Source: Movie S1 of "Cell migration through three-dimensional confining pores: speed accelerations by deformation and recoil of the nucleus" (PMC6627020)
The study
The authors film human HT1080 fibrosarcoma cells moving through 3D collagen and microdevices, measure nuclear stiffness, shape and speed, and test how these relate to cell-cycle phase, chromatin condensation and lamin A/C.

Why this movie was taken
It is part of the cell-cycle experiments. Cells stably express the nuclear Fucci indicator: red only = G1, red plus green (yellow) = S-Start, green only = S/G2. They are in a collagen lattice with GM6001, a metalloproteinase inhibitor that blocks collagen degradation. Left: fluorescence over brightfield, with cell bodies in different layers. Middle: fluorescence only. A box marks the followed cell at the start; its track is drawn with some steps coloured by the authors. Right: its nucleus enlarged, in Fucci-red, Fucci-green, merge with phase label, and computed outline. Pathway microscopy, 37°C; printed clock 0 to 236 min, about 4 min per frame. Scale bar length not stated.

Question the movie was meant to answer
How do the movement, nuclear size and nuclear shape of a single cell in collagen relate to its cell-cycle phase?

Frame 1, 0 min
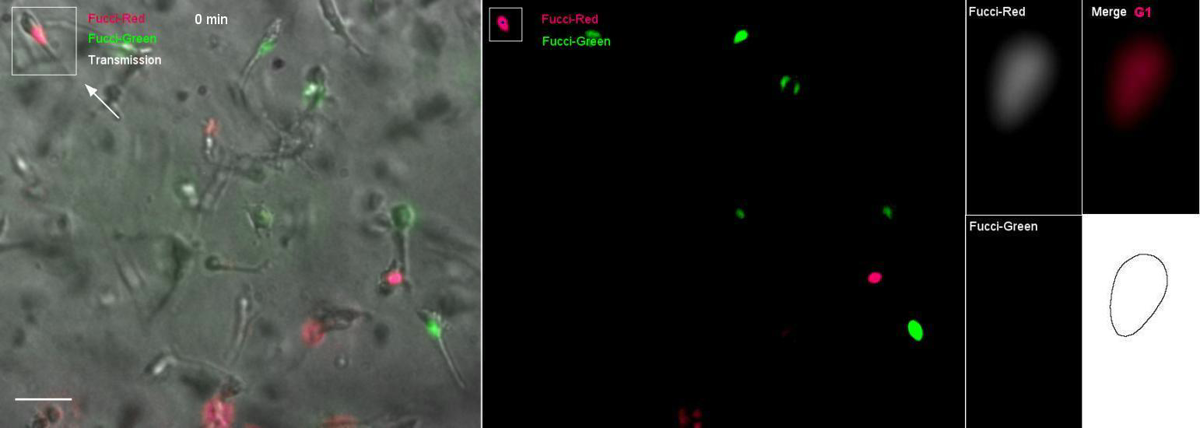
Human fibrosarcoma cells are moving through a collagen mesh they cannot cut, because GM6001 blocks their metalloproteinases. From other work, such cells grip fibrils through integrins, pull with actomyosin and squeeze through existing gaps. The cytoplasm adapts easily, but the nucleus, stiffened by lamin A/C and chromatin, can limit passage through small pores. Since the nucleus generally grows as DNA replicates, cell-cycle phase could alter how hard that squeeze is, and this movie asks whether movement, nuclear size and nuclear shape change with phase in one cell.

Fucci reports phase through regulated protein destruction: the Cdt1-based Fucci-red probe accumulates in G1 and is degraded during S, while the geminin-based Fucci-green probe is destroyed in G1 and accumulates from S onward.

The followed cell is now in G1, its nucleus carrying Fucci-red with no detectable Fucci-green. Its body is drawn out like a spindle, as expected of mesenchymal migration, and its nucleus is a smooth ovoid, narrower at one end, without a sharp constriction. The taper may reflect mild squeezing, but one frame cannot show this, nor whether the cell is moving. Neighbours carry either probe, so the population is unsynchronised, although dim nuclei may simply lie in other layers.

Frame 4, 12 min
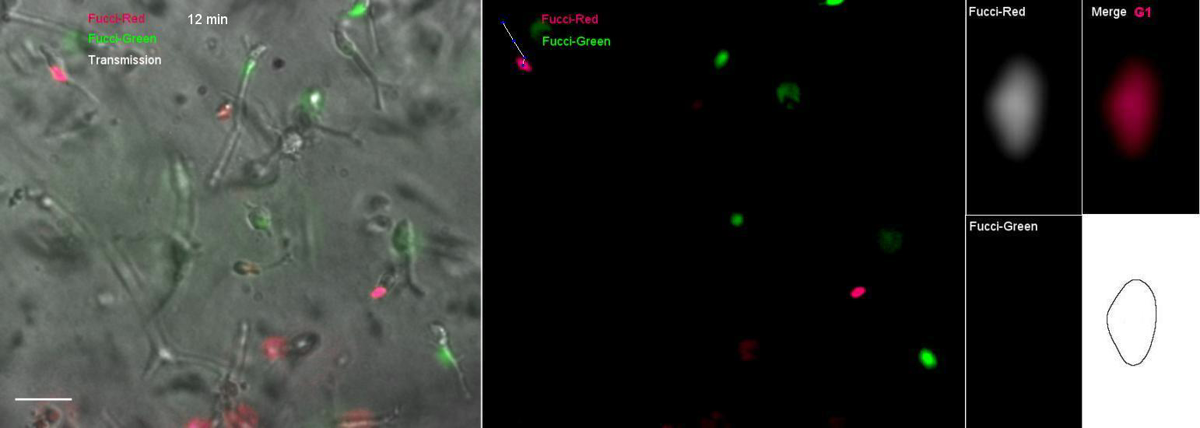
The G1 cell is migrating persistently through the uncut collagen, and its nucleus deforms as it travels. The cell advances in nearly one direction, with two longer steps over the first 8 min and a clearly shorter one by 12 min. The nucleus narrows into a rod during the faster steps, with a shallow dent along one side at 4 min, then becomes shorter and broader with a one-sided bulge as the cell slows.

This supports mild squeezing over the static taper alone: actomyosin probably pulls the nucleus along a tight fibril-lined path, and it partly rounds up where space opens or tension drops. The bulge could instead mark nuclear material pressed against a fibre, or a nucleus rotated in depth, since the outline is only a projection.

Fucci-red persists without detectable Fucci-green, so these changes occur within G1. They take minutes, pointing to mechanics rather than cell-cycle progression, and projected nuclear size shows no clear growth.

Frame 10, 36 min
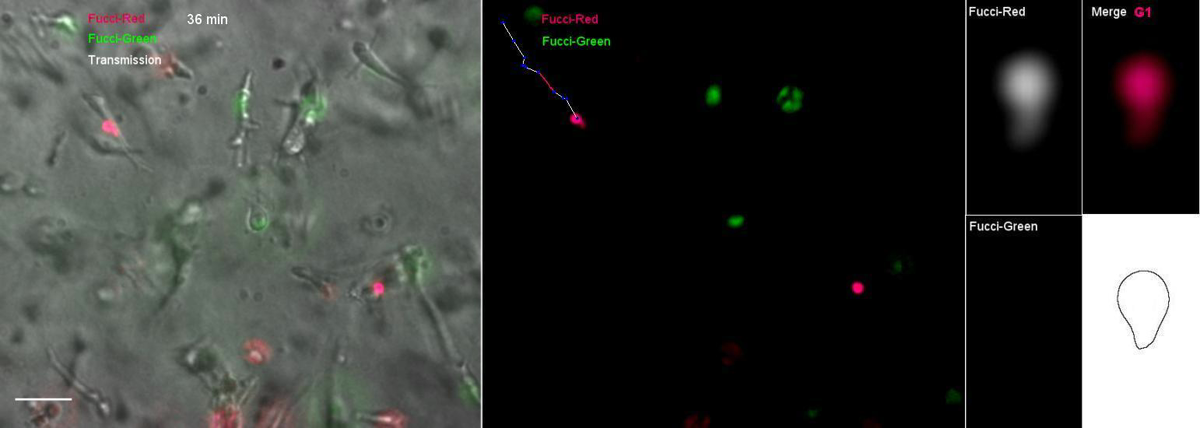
The G1 cell is probably working its nucleus through successive tight gaps, since nuclear deformation comes and goes as the cell advances. After almost stalling to 16 min, it turns slightly and moves on. Its nucleus forms two lobes joined by a waist at 20 min, then becomes compact and nearly round by 24 min, losing about a third of its projected area across a step of about one nuclear length. That sequence fits a nucleus pulled through a fibril-lined constriction and then recoiling. Rotation in depth could also shrink the outline, as collagen is not resolved. The cell then slows to 32 min and makes an equally long step by 36 min, but this time its nucleus stays tapered, thin end apparently forward. Fast passage therefore does not always leave the nucleus rounded.

Fucci-red's peak brightens by nearly half at 24 min but its total rises only about 14%, so a rounder nucleus concentrating the same probe explains most of it. Fucci-green stays undetectable: all this happens within G1. Another G1 neighbour barely moves while its nucleus rounds, so phase alone does not set speed.

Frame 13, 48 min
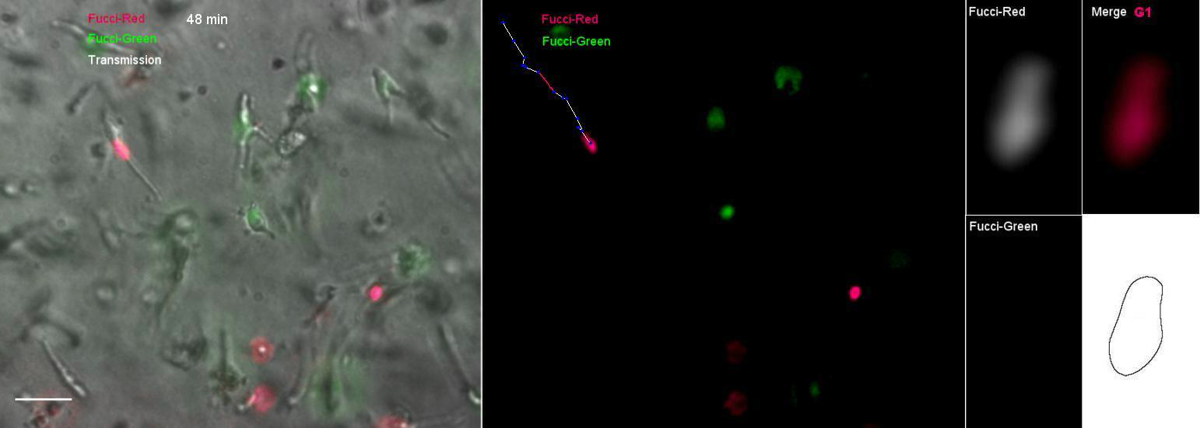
The G1 cell is moving in a stall-and-surge pattern, probably as its nucleus resists and then yields at a narrow path. It takes a modest step by 40 min, barely moves to 44 min, then makes a much longer step by 48 min. A slender process keeps reaching ahead of the nucleus, so protrusion continues while the nucleus lags.

At 36 min the nuclear bulk lay behind a thin leading end. The nucleus fills out into a broad ovoid through the stall, then lengthens during the surge, with a dent on one side and most of its bulk now in front. That reversal fits actomyosin drawing nuclear contents forward past a fibre. However, the rounding in between means the thin end at 36 min did not simply lead to continuous squeezing, and rotation could contribute.

Fucci-red dims gradually, but Fucci-green stays undetectable, so spreading or focus is likelier than S-phase entry. The larger outline at 44 min is therefore not evidence of cell-cycle growth.

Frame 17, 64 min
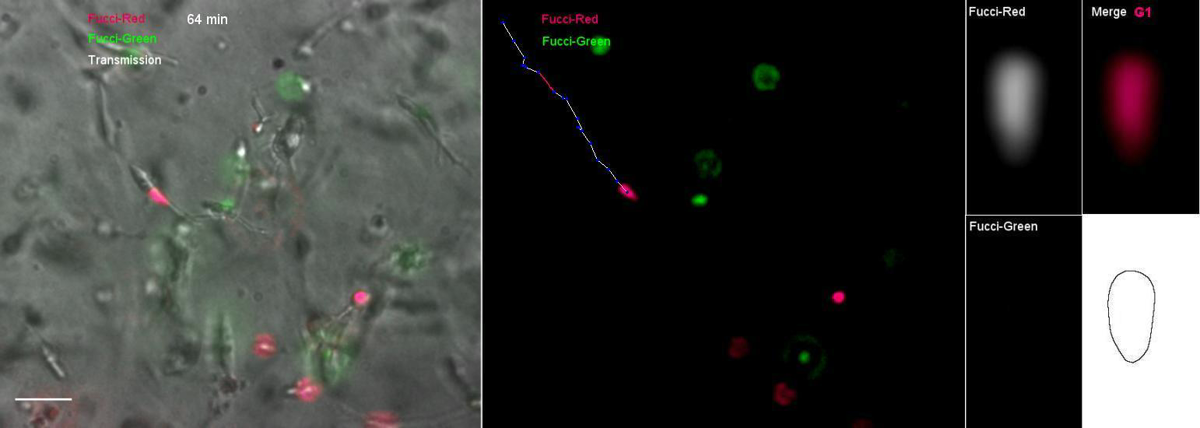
The G1 cell now advances steadily through the uncut collagen instead of stalling and surging: its four steps from 48 to 64 min are similar in length and keep nearly the same heading. Its leading process still extends ahead, so protrusion, adhesion and contraction are probably keeping pace with the nucleus along a fairly continuous gap.

The nucleus stays deformed without stopping. It is a bent rod at 52 min, then by 56 min its bulk lies behind a thinner end pointing forward, and it remains tapered to 64 min. So a forward taper does not itself mean a stall. This return of bulk to the rear also weakens my 48 min reading of contents pulled past a fibre; entry into another gap or rotation could explain it.

Fucci-red recovers by 56 min while Fucci-green stays undetectable, supporting reversible spreading or focus over S-phase entry. Nearby, an S/G2 nucleus flattens as it shifts, then nearly stops, so movement with nuclear deformation is not unique to G1.

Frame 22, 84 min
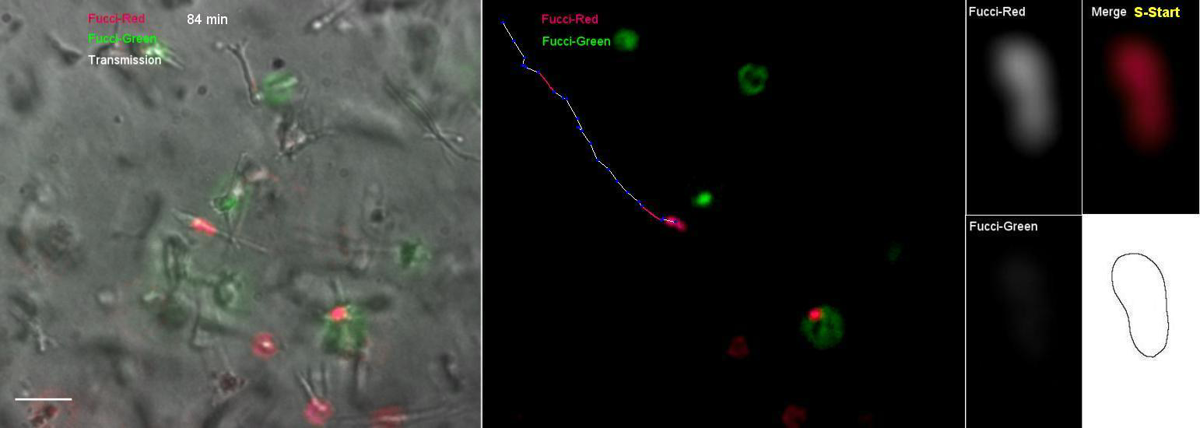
The followed cell appears to be entering S phase while still squeezing through the uncut collagen. Fucci-green first becomes faintly detectable around 76 min and persists to 84 min, and the authors label the cell S-Start from 80 min. From other work, the geminin-based probe accumulates once APC/C-Cdh1 is switched off near the G1/S boundary. Fucci-red still dominates, as expected before its probe is degraded, and its dimming at 84 min could equally reflect the nucleus bending or leaving focus.

Migration is uneven again. The nucleus is compact at 68 min, then two-lobed with a waist at 72 min as the cell barely advances, and becomes a smooth ovoid by 76 min across the longest step. This repeats the 20–24 min sequence and strengthens the case for constriction followed by release. The cell then pauses to 80 min and advances with a bent, dented nucleus by 84 min.

Similar deformation therefore spans the phase change, with no sustained increase in projected nuclear size yet.

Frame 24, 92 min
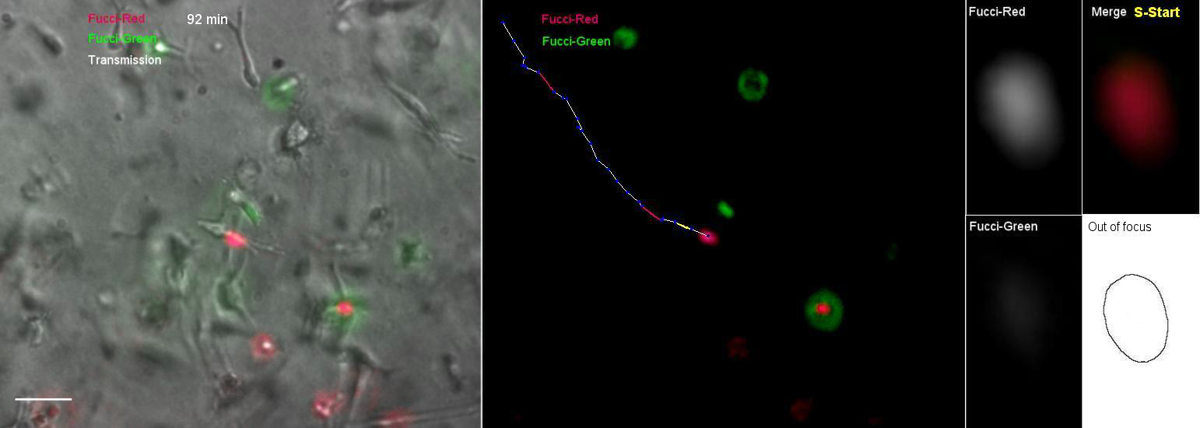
The S-Start cell keeps advancing through the uncut collagen, and probably also climbs or dives along a gap that leaves the imaging plane. It takes two similar steps on nearly the same heading, with a process still reaching ahead, so early S-phase entry has not visibly interrupted protrusion or traction.

The bent nucleus of 84 min becomes an ovoid with a dim leading end at 88 min, then a broad, evenly blurred ovoid at 92 min. This could be recoil after a squeeze, but the authors mark both time points out of focus. The front of the nucleus may simply have tilted away first, so neither the lost dent nor the wider outline shows relaxation or growth. Fucci-red dimming at 92 min likewise cannot be read as Cdt1-probe destruction, while Fucci-green stays faint.

The nearby S/G2 nucleus shifts abruptly by 88 min as it narrows, then nearly stops while remaining elongated, so a deformed shape can outlast movement.

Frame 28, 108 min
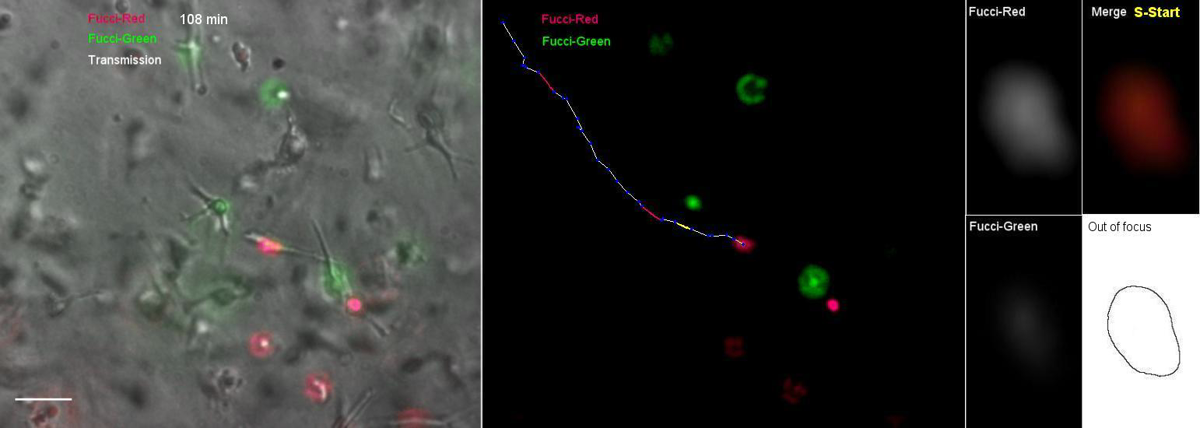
The S-Start cell is still migrating through the uncut collagen, but haltingly. It barely advances to 96 min, takes a longer step by 100 min, then makes a shorter and a longer one. A long, thin process stays ahead of the nucleus, so protrusion probably continues while nuclear transport varies.

The nucleus rounds by 100 min, broadens with a shallow side dent by 104 min and tapers forward by 108 min, perhaps meeting another gap. The authors mark every time point out of focus, so tilt remains an alternative and the broader outline is not evidence of growth. By 108 min Fucci-green rises slightly relative to Fucci-red; this fits early S phase, but the balance fluctuates.

The nearby S/G2 nucleus jumps the opposite way by 96 min, then becomes compact and nearly stops, consistent with release from a squeeze. Farther ahead, an apparently double-positive cell resolves into a G1 nucleus and a blurred S/G2 nucleus moving apart at different depths, so overlapping signal alone does not identify S-Start.

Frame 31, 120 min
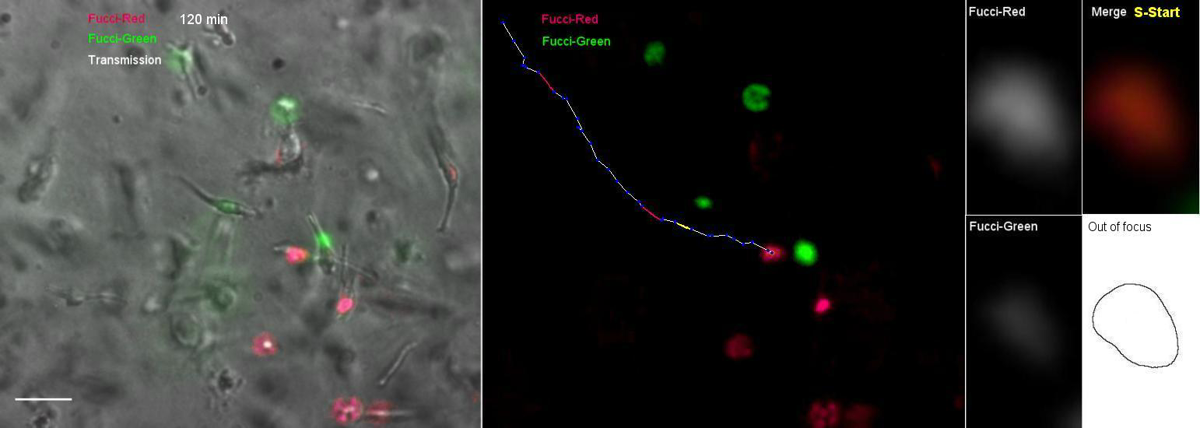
The S-Start cell keeps its stop-and-go migration through the uncut collagen: a short step to 112 min, a clearly longer one to 116 min, then almost none to 120 min. Its nucleus keeps a bulky rear and thinner front at 112 min, evens into a longer ovoid during the long step, then broadens as it stalls. This again fits actomyosin drawing the nucleus forward before it recoils or meets resistance, but every time point is marked out of focus.

The S/G2 nucleus ahead shifts abruptly toward the followed cell by 120 min, and the two cells' projected paths now meet. Contact might contribute to the stall, but their depths may differ.

Several previously unseen Fucci-red nuclei appear together at 120 min, so a focus or exposure change is likelier than synchronous probe accumulation. The followed nucleus's wider outline is therefore not evidence of growth. Its relatively stronger Fucci-green contribution at 116 min also partly reverses, leaving early S phase without clear further progression.

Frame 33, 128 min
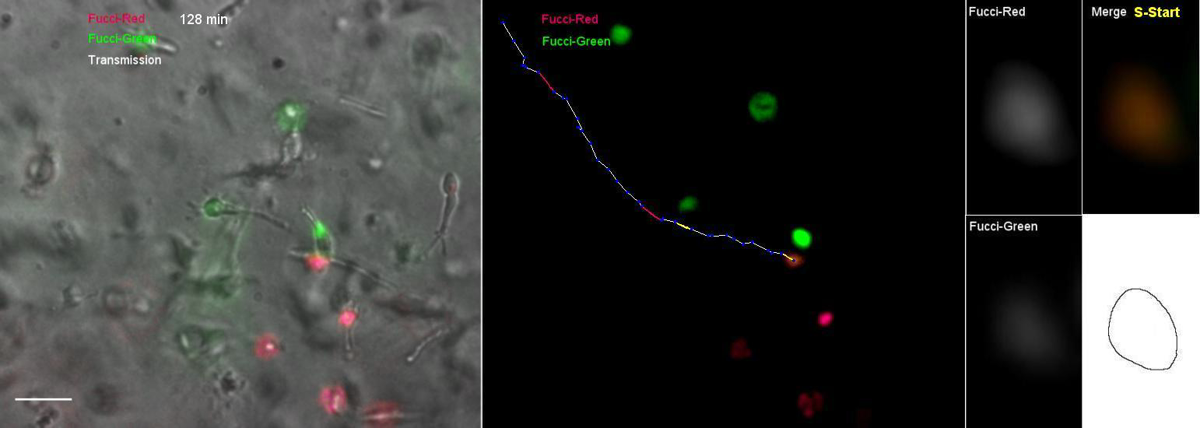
The S-Start cell resumes migration after its brief stall, taking two similar steps with a slight turn that carry its nucleus alongside the S/G2 cell ahead. If they touch, the contact has not blocked it; the S/G2 nucleus shifts aside by 124 min, then barely moves. The followed nucleus narrows into a rod as movement restarts, then shortens and broadens by 128 min without stopping. With the out-of-focus mark gone, this fits renewed squeezing and partial recoil, and shows no growth.

Fucci-red falls while faint Fucci-green holds up better, tipping the balance toward green. Early Cdt1-probe destruction could contribute, but G1 neighbours dim too and the nuclei that appeared at 120 min vanish, confirming that much of the earlier brightness was optical.

A distant S/G2 cell resembles the earlier G1 sequence: its nucleus looks two-lobed while barely advancing at 124 min, then compact after a long step. Constriction and release are therefore probably not confined to one phase.

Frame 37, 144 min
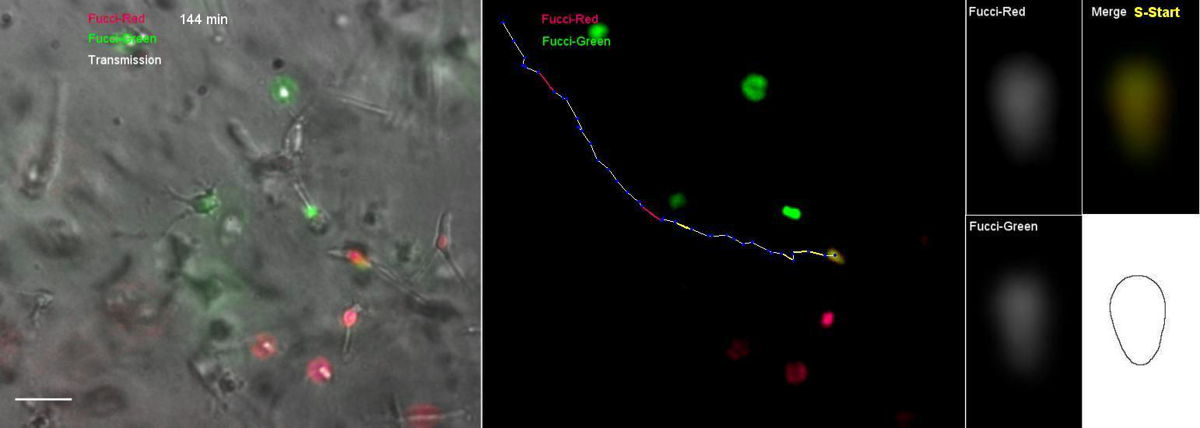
The followed cell is probably progressing through early S phase as it migrates past its S/G2 neighbour. Its nucleus gains Fucci-green over successive time points while Fucci-red persists, bringing the probes much closer to balance. G1 neighbours gain no obvious Fucci-green, so focus alone is an unlikely cause. This strengthens the hint of progression at 128 min, through geminin-probe accumulation more than wholesale Cdt1-probe loss.

Migration nearly pauses to 132 min as the nucleus becomes club-shaped, with a narrow end apparently pointing forward. The cell then makes longer steps to 136 and 140 min as the nucleus becomes a smooth ovoid, before a shorter step to 144 min leaves it pear-shaped. This again fits squeezing and partial recoil, with rotation still possible, and its projected size shows no sustained increase.

The S/G2 nucleus retreats from the followed cell and looks two-lobed by 144 min, probably from local compression. The two cells separate, so any contact was brief and did not trap the followed cell.

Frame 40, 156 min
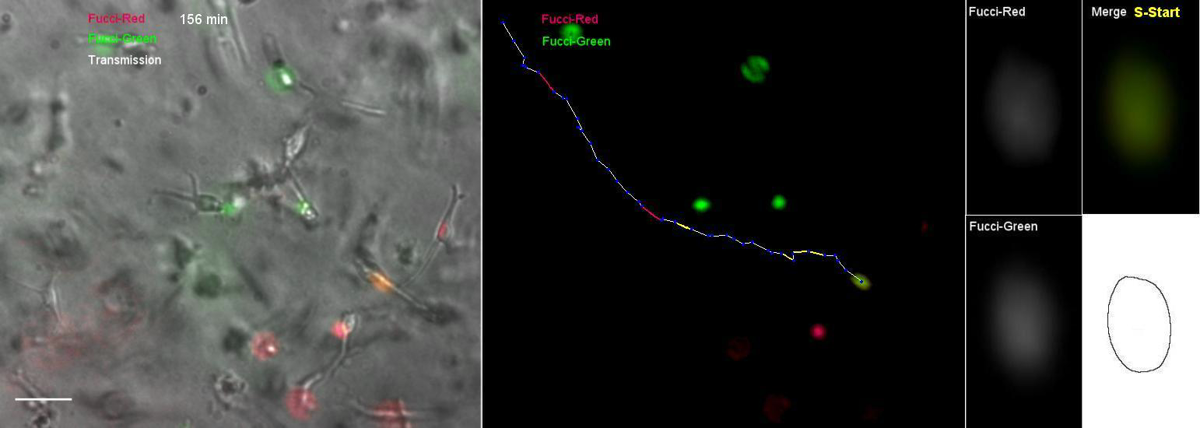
The S-Start cell turns onto the line of its leading process and accelerates after a near-stall, its three steps lengthening one after another. Its pear-shaped nucleus shortens into a compact ovoid by 148 min, broadens by 152 min, then lengthens during the largest step. Actomyosin is probably drawing a partly recoiled nucleus into the path already opened by the process. The projected outline is wider at both later time points, but flattening, rotation or blur could explain this as well as S-phase growth.

Summed over the nucleus, Fucci-red falls by about a fifth while Fucci-green rises by about a quarter. Nearby G1 nuclei dim too, so focus may contribute, but it would not push two probes in one nucleus in opposite directions; early Cdt1-probe destruction is now more plausible.

The two-lobed S/G2 nucleus rounds by 148 min, consistent with local compression being released. The G1 neighbour extends a much longer process while its nucleus follows only a short way along it, so protrusion alone does not ensure nuclear transport.

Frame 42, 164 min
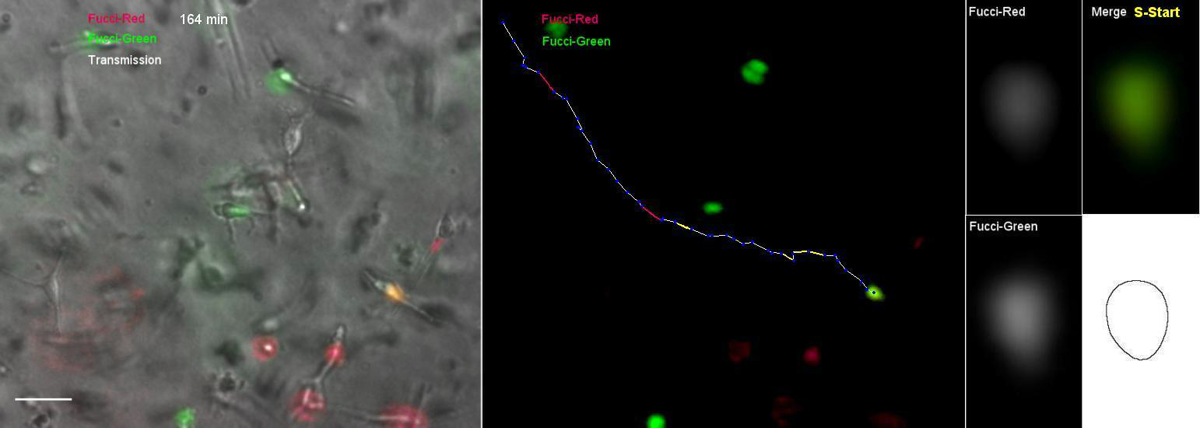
The S-Start cell is probably progressing further through early S phase while its nucleus slows again. Fucci-green rises at each time point, by more than a third in total, whereas Fucci-red recovers slightly by 160 min and ends where it began. The balance therefore shifts here by geminin-probe accumulation, and the Cdt1-probe loss suggested at 156 min has not continued. Nuclear compaction may concentrate both probes, but would not explain the green-dominated shift.

Two shorter steps follow the surge, on much the same heading. The nucleus tapers forward at 160 min, then becomes compact and rounder by 164 min, as if its tip met a narrow gap and recoiled, though tilt remains possible. Its projected outline shrinks, so the wider outlines at 152–156 min were not sustained S-phase growth.

Beside it, a G1 nucleus advances into the process already laid along the matrix, so that cell couples protrusion to nuclear transport. The S/G2 nucleus left behind fades out within 8 min, ending a decline that began around 120 min. A loss that gradual, with no visible division, fits leaving focus better than geminin-probe destruction at mitotic exit.

